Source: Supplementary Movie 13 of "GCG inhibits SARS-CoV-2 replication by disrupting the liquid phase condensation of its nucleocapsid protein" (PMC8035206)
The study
The authors work on the nucleocapsid protein (N) of SARS-CoV-2, an RNA-binding protein involved in packaging the viral genome. They ask how N behaves when mixed with RNA, in purified form and in cells, and whether sequence variants or chemicals alter this behaviour.

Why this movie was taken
It is one of a pair of time-lapse movies comparing two versions of N, R203/G204 (Supplementary Movie 12) and the double substitution R203K/G204R (this movie). There are no cells: recombinant N R203K/G204R fused to mEGFP (20 µM), made in E. coli, is mixed with a Cy5-labelled 60-nt viral RNA (40 ng/µl) in a glass-bottom dish. The methods give the buffer as 10 mM sodium phosphate, 150 mM NaCl, pH 6.5. mEGFP marks the protein and Cy5 the RNA; green is presumably protein, red presumably RNA and yellow their overlap, though the text does not state the display colours. Single panel, 32 frames. The frame interval is not given, and no clock or scale bar is visible in the frames supplied.

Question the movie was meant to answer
How are the R203K/G204R protein and the RNA distributed after mixing, and does this change over time?

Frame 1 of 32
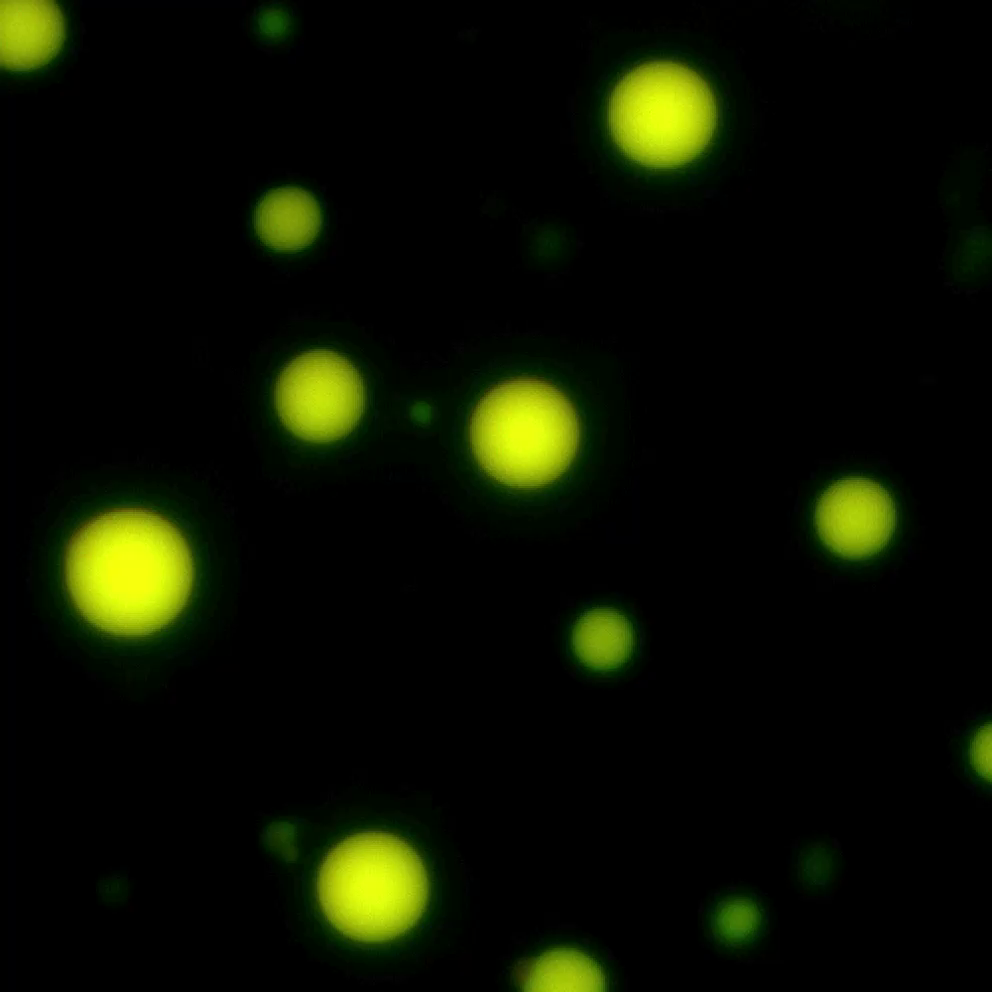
The N protein and the viral RNA have already condensed together into liquid-like droplets by this first frame, so the movie begins after phase separation has started. N has two folded domains, both of which bind RNA and one of which also holds N in dimers, joined and flanked by disordered segments. From other work, weak contacts of several of these regions with RNA and with each other let N and RNA form a network that separates into a dense phase (PMC7737613). Residues 203 and 204 lie in the positively charged serine/arginine-rich linker; R203K keeps the positive charge and G204R adds one, which could strengthen RNA contacts, and another study reports enhanced viral RNA binding by this variant (PMC8807822). The movie tests where this variant and the 60-nt RNA go, and whether that changes with time.

Here mEGFP and Cy5 overlap throughout the larger droplets, with no visible core or shell of either, so protein and RNA share one phase. The surrounding solution is dark, but the display cuts off faint signal, so how much N stays dissolved cannot be judged. The round outlines suggest surface tension acting on a fluid, though only fusion and relaxation would show that. The larger droplets are brighter at their centres, probably because they are thicker there. The smallest bodies show mostly mEGFP; they may hold less RNA, or be out of focus with Cy5 too faint to see.

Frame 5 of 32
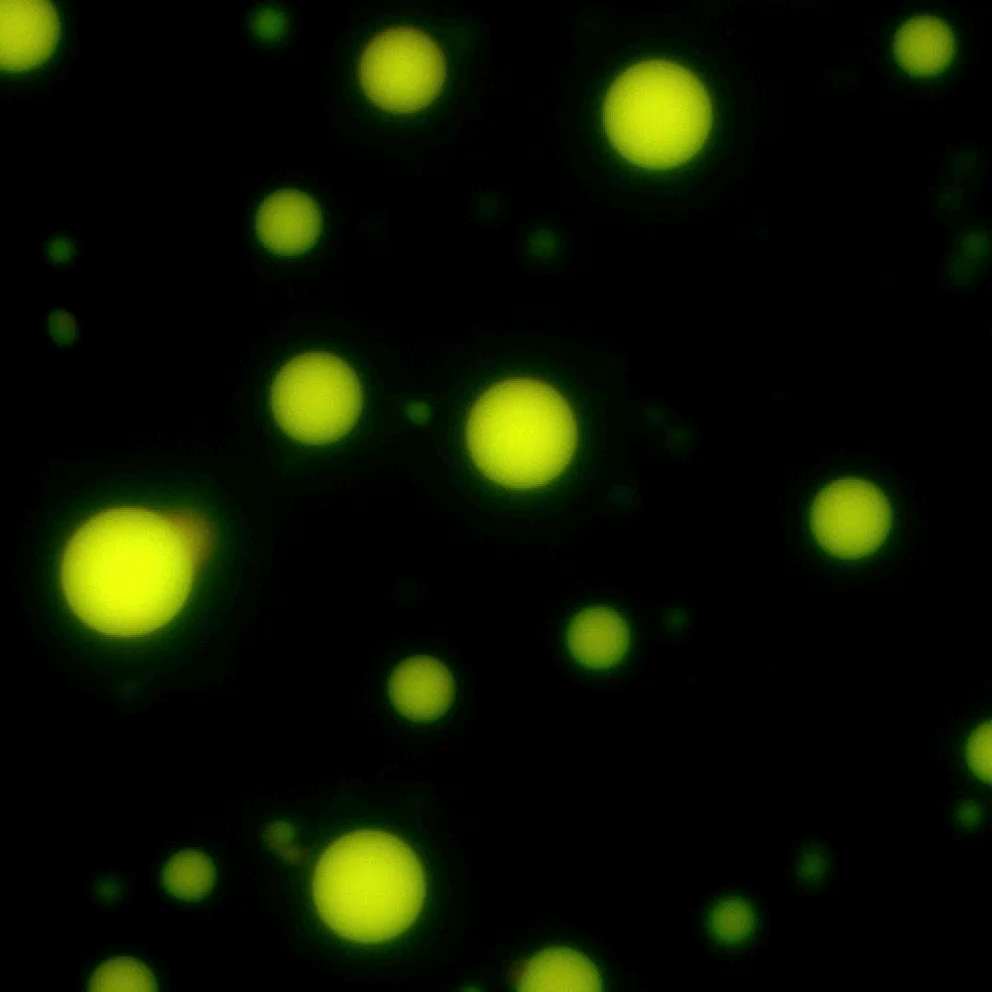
The dense protein-RNA phase is collecting on the dish floor, as droplets formed higher in the solution sink because they are denser than the buffer. New droplets appear already round and near full size instead of growing from specks. One near the top edge was a blur a frame ago and is now sharp, as expected of a body descending into focus. Isolated droplets already in view have widened by only about 4% since frame 1 while dimming slightly, probably by spreading on the glass or through a small focus shift, so arrival, not local growth, adds most of the visible condensate here.

The largest droplet is already merging with a Cy5-tinted body. The body reached its edge two or three frames ago, and by now the two share one continuous, teardrop-like outline about 9% longer than wide, with no dark gap in either label. The body looks Cy5-rich, but so did the sinking droplet before it sharpened with both labels overlapping, so focus or timing differences between channels probably explain the tint. The mostly mEGFP look of the smallest bodies is therefore weak evidence for less RNA. In focused droplets, N and RNA remain mixed.

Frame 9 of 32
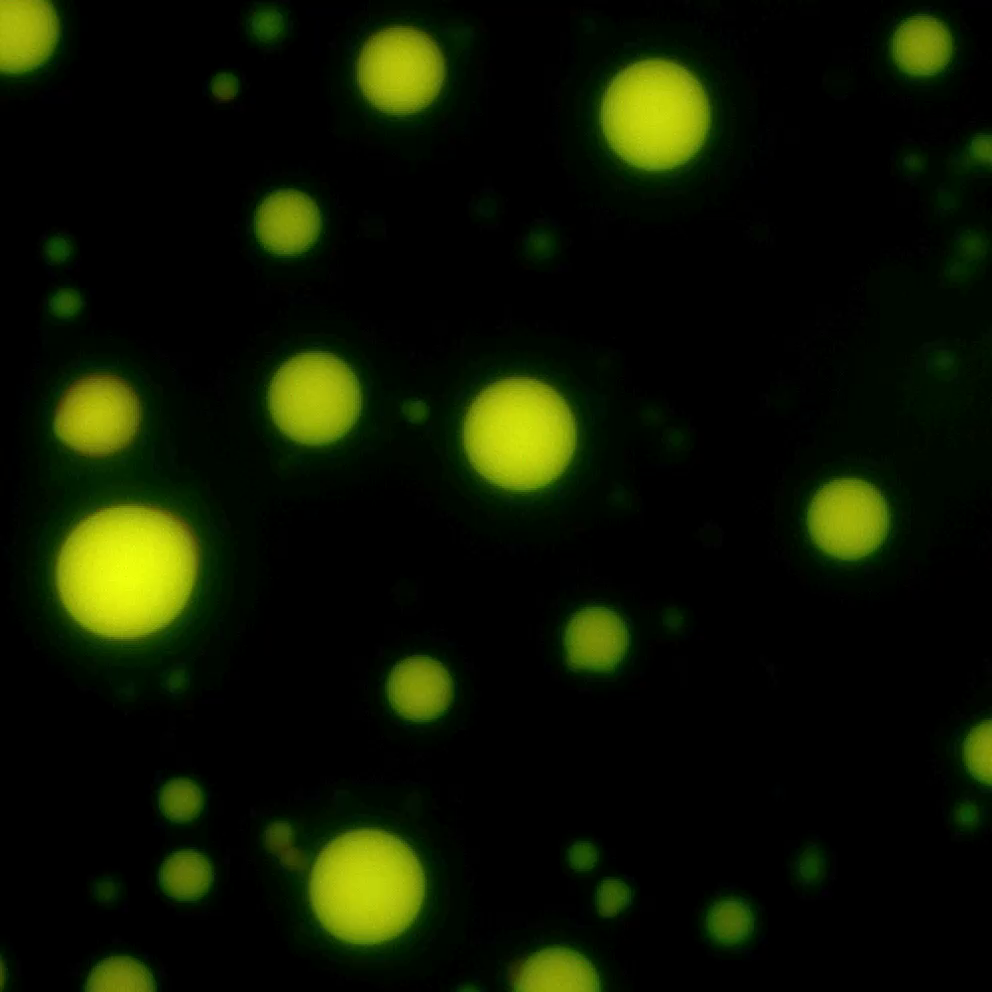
The dense protein-RNA phase now behaves like a viscous liquid: the largest droplet has nearly absorbed the Cy5-tinted body that joined it. Its outline was most stretched at frame 6, about 10% longer than wide, and is now broader and rounder, about 7% longer than wide, as expected when surface tension pulls two droplets into one. Fusion takes several frames, so N-RNA contacts are probably numerous enough to resist flow but still exchange partners; without a frame interval, viscosity cannot be estimated.

Droplets also keep landing. A mid-sized one that appeared above the largest stays Cy5-tinted while nearly stationary, so timing between channels cannot fully explain its tint. It may be richer in RNA, or sit at a height where the two labels focus differently. Its mEGFP-rich bump, and another on a droplet right of centre, are probably small droplets touching or starting to merge. Most other droplets change little beyond a slight widening, with N and RNA still together.

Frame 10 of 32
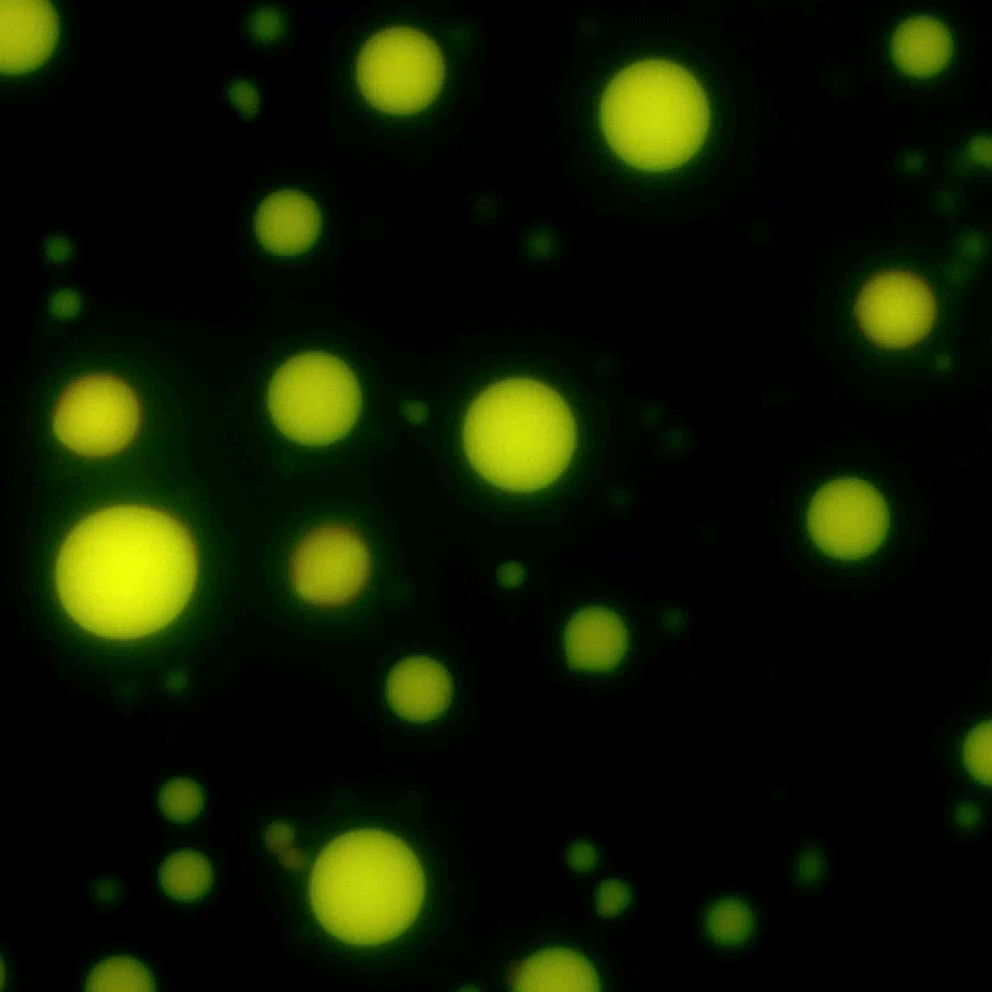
Sedimentation is still delivering condensed N and RNA to the dish floor faster than the droplets already there change. Two mid-sized droplets and a small one now sit where the previous frame showed dark solution. They did not visibly take material from neighbours, which kept their size, so they almost certainly condensed and grew higher up before sinking in. A faint mEGFP haze around the left-hand droplets probably comes from more condensate overhead.

Both mid-sized arrivals carry a Cy5-tinted rim with mEGFP spread unevenly inside it, like the earlier tinted droplet, whose centre is now brighter in both labels. Since this pattern recurs in newcomers, their height above the focal plane probably explains it better than a separate RNA-rich population, though that is not excluded. The earlier droplet's mEGFP-rich bump is meanwhile smoothing: its outline has gone from 18% to 12% longer than wide in three frames, consistent with surface tension drawing a small droplet in.

The largest droplet is still about 7% longer than wide, so its rounding after fusion has slowed but is not finished. Settled droplets still hold N and RNA together.

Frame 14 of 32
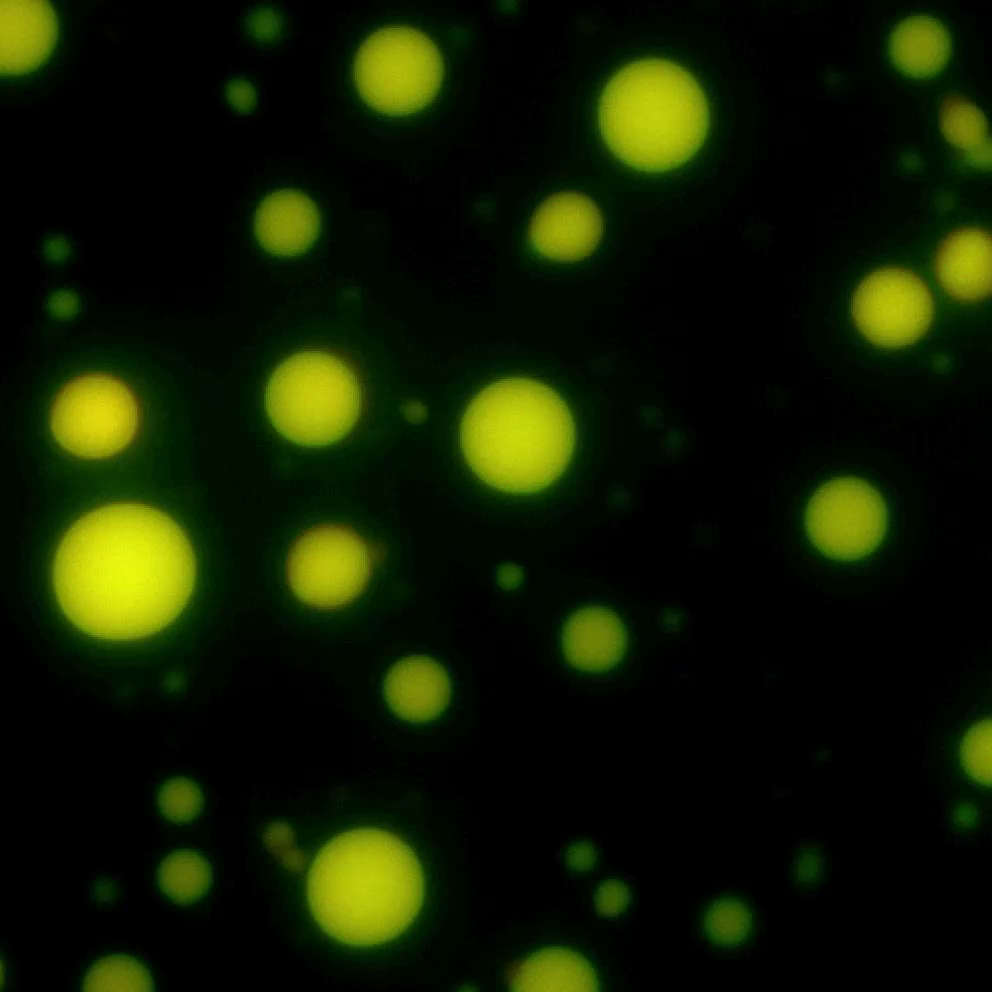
Sinking condensates are now enlarging by landing on and merging with droplets already on the dish floor. A small droplet below the large one near the top was approached by a faint, mostly Cy5 blur, which one frame later was a sharp, mid-sized droplet with an mEGFP-rich bulge exactly where the small droplet had sat. The bulge has blended into one smooth outline, but the joined droplet stays oval, about 12% longer than wide, so its relaxation is slow or held up. The bump on the droplet right of centre has smoothed away.

The upper-middle droplet has just gained a Cy5-tinted flank and begun to brighten, probably as another body lands on top of it. The droplet right of the largest one has acquired a small Cy5-tinted nub. Two more droplets arrived at the right edge; the upper one seems to touch a neighbour, while the lower stays separate from the adjacent droplet. The largest droplet is slightly rounder, now about 5% longer than wide. Recent mid-sized arrivals keep their Cy5-to-mEGFP balance while stationary, so whatever sets their tint, height or composition, has not changed since landing. N and RNA still share the dense phase.

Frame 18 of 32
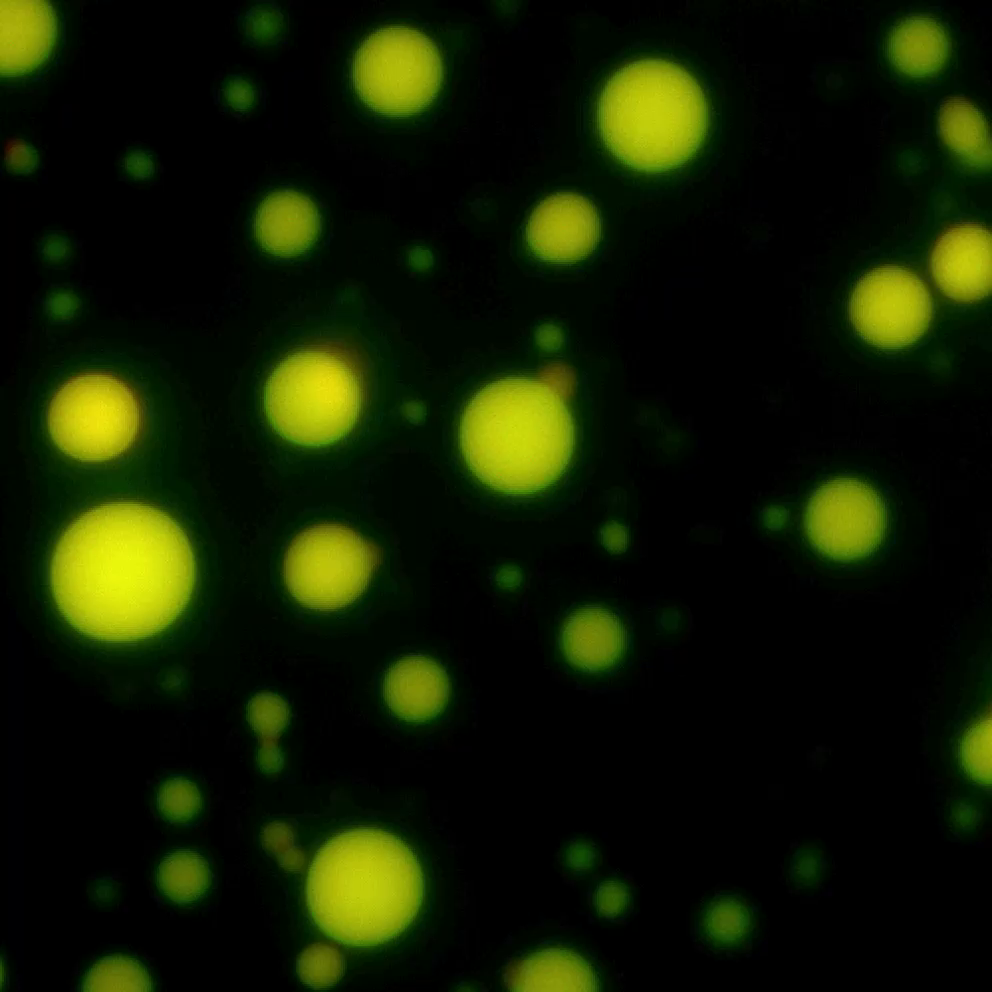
The dense protein-RNA phase is still settling onto the dish floor, but the newcomers are now mostly small droplets, as expected if larger ones, which sink faster, landed first. Several were preceded by a faint Cy5-tinted spot nearby, then showed mostly mEGFP once settled one frame later. The same droplet thus changes tint as it descends, so the two labels probably come into focus at different heights. For these small droplets this favours focal height over channel timing or RNA-rich composition, and supports N and RNA sharing one phase.

Contact does not lead to immediate fusion. A Cy5-tinted body has landed against the central droplet, probably on its shoulder above the glass, and stays distinct for two frames. The upper-middle droplet has brightened by about a fifth in both labels, off-centre toward its Cy5-tinted flank, as if the newcomer is perched on it. The small nub on the droplet right of the largest one has broadened into a continuous taper, consistent with slow merging. At lower left, two small droplets landed joined by a thin Cy5-tinted bridge. The droplet pair at the right edge remains separate. Larger droplets without new contacts barely change and do not dissolve; whether they stiffen cannot be seen while they rest.

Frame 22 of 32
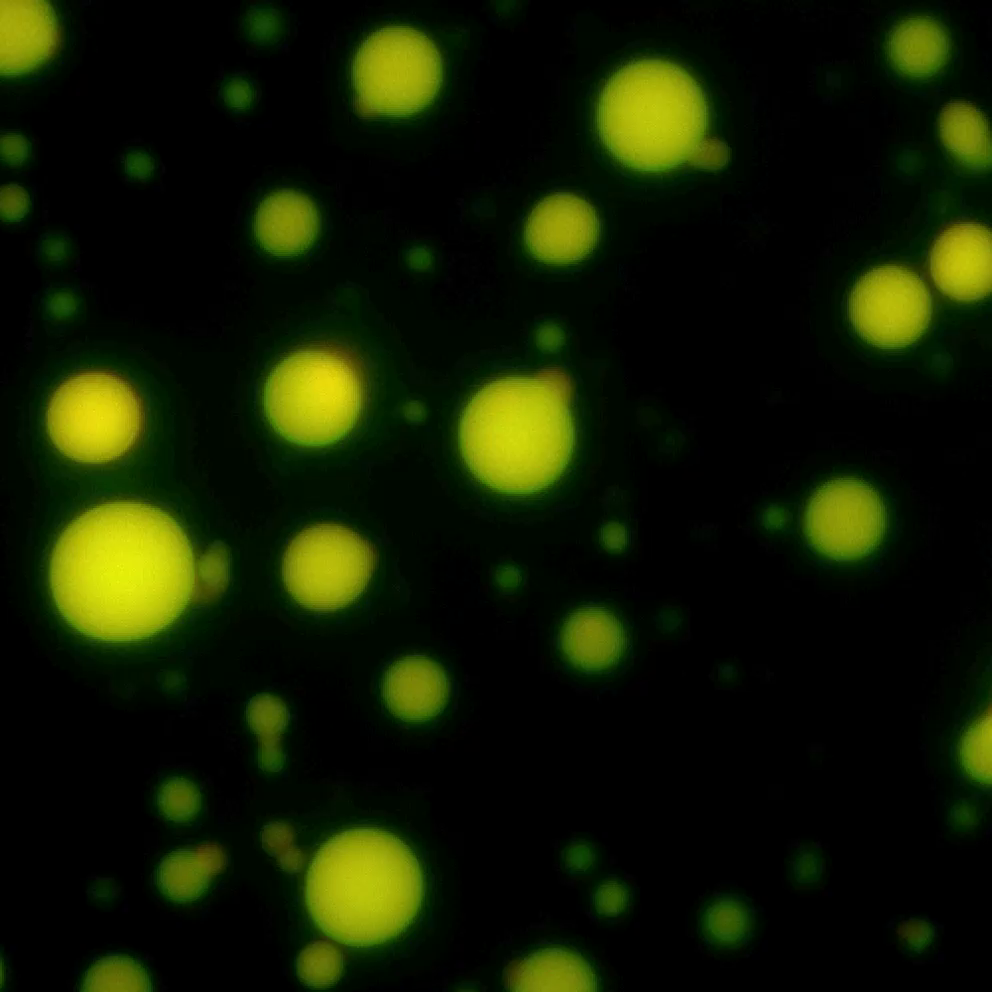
The condensates are still growing mainly by landing and contact, but the final step, merging, is now clearly the slow one. Small droplets have come to rest against the droplet near the top edge, the large one to its right, the largest and a small one at lower left; all four pairs remain distinct. On the central droplet, the body that landed earlier is being drawn in but still shows as a separate Cy5-tinted bulge, and the nub right of the largest is flattening into a taper. The lower-left dumbbell is also coalescing: its mEGFP neck, about 70% as bright as the smaller droplet on landing, is now about 90%. The dense N-RNA phase can therefore still flow.

In a simple liquid, smaller droplets should fuse and round up sooner than the largest droplet did, so this lag probably reflects slow drainage of the solution between them, contact that is only apparent from above, pinning to the glass, or gradual stiffening of the N-RNA network. The right-edge pair is still separate.

The irregular body beside the largest keeps its offset mEGFP and Cy5 patches for two frames, arguing against motion; it may be a cluster seen at different focal heights. Settled droplets keep both labels together.

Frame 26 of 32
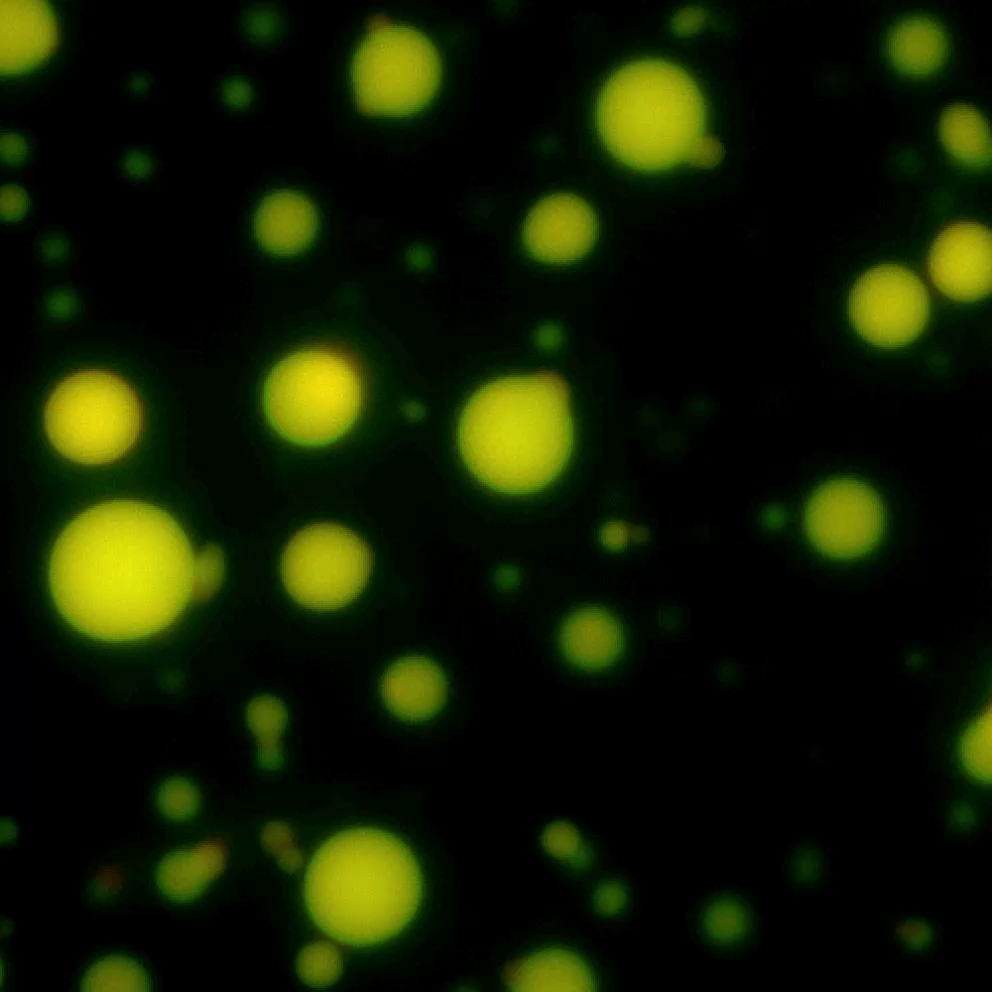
The dense N-RNA phase is still merging after contact. The body beside the largest droplet has lost most of its separate mEGFP and Cy5 patches and is now one oval pressed closer to it, supporting a cluster that is coalescing. The lumps on the droplet near the top edge and on the central droplet have blended into broader shoulders, and the droplet right of the largest is nearly round. The lower-left dumbbell has almost lost its mEGFP neck but stays elongated, so the neck fills faster than the whole body rounds up.

Small condensates still arrive, often on top of residents. A tiny droplet right of the centre suddenly brightened in both labels at frame 24, probably because a newcomer landed over it, and a second body now sits distinctly at its side. Others landed beside a small droplet at lower right and on the already joined pair at lower left, and a new bump appeared on top of the droplet near the top edge. Because a newcomer seen from above can hide behind a resident, the sudden brightening does not show fast fusion. The right-edge pair and the small droplet below the large lower one stay separate. Slow drainage, pinning to the glass or local stiffening could make fusion uneven.

Settled droplets without new contacts barely change, and keep protein and RNA mixed.

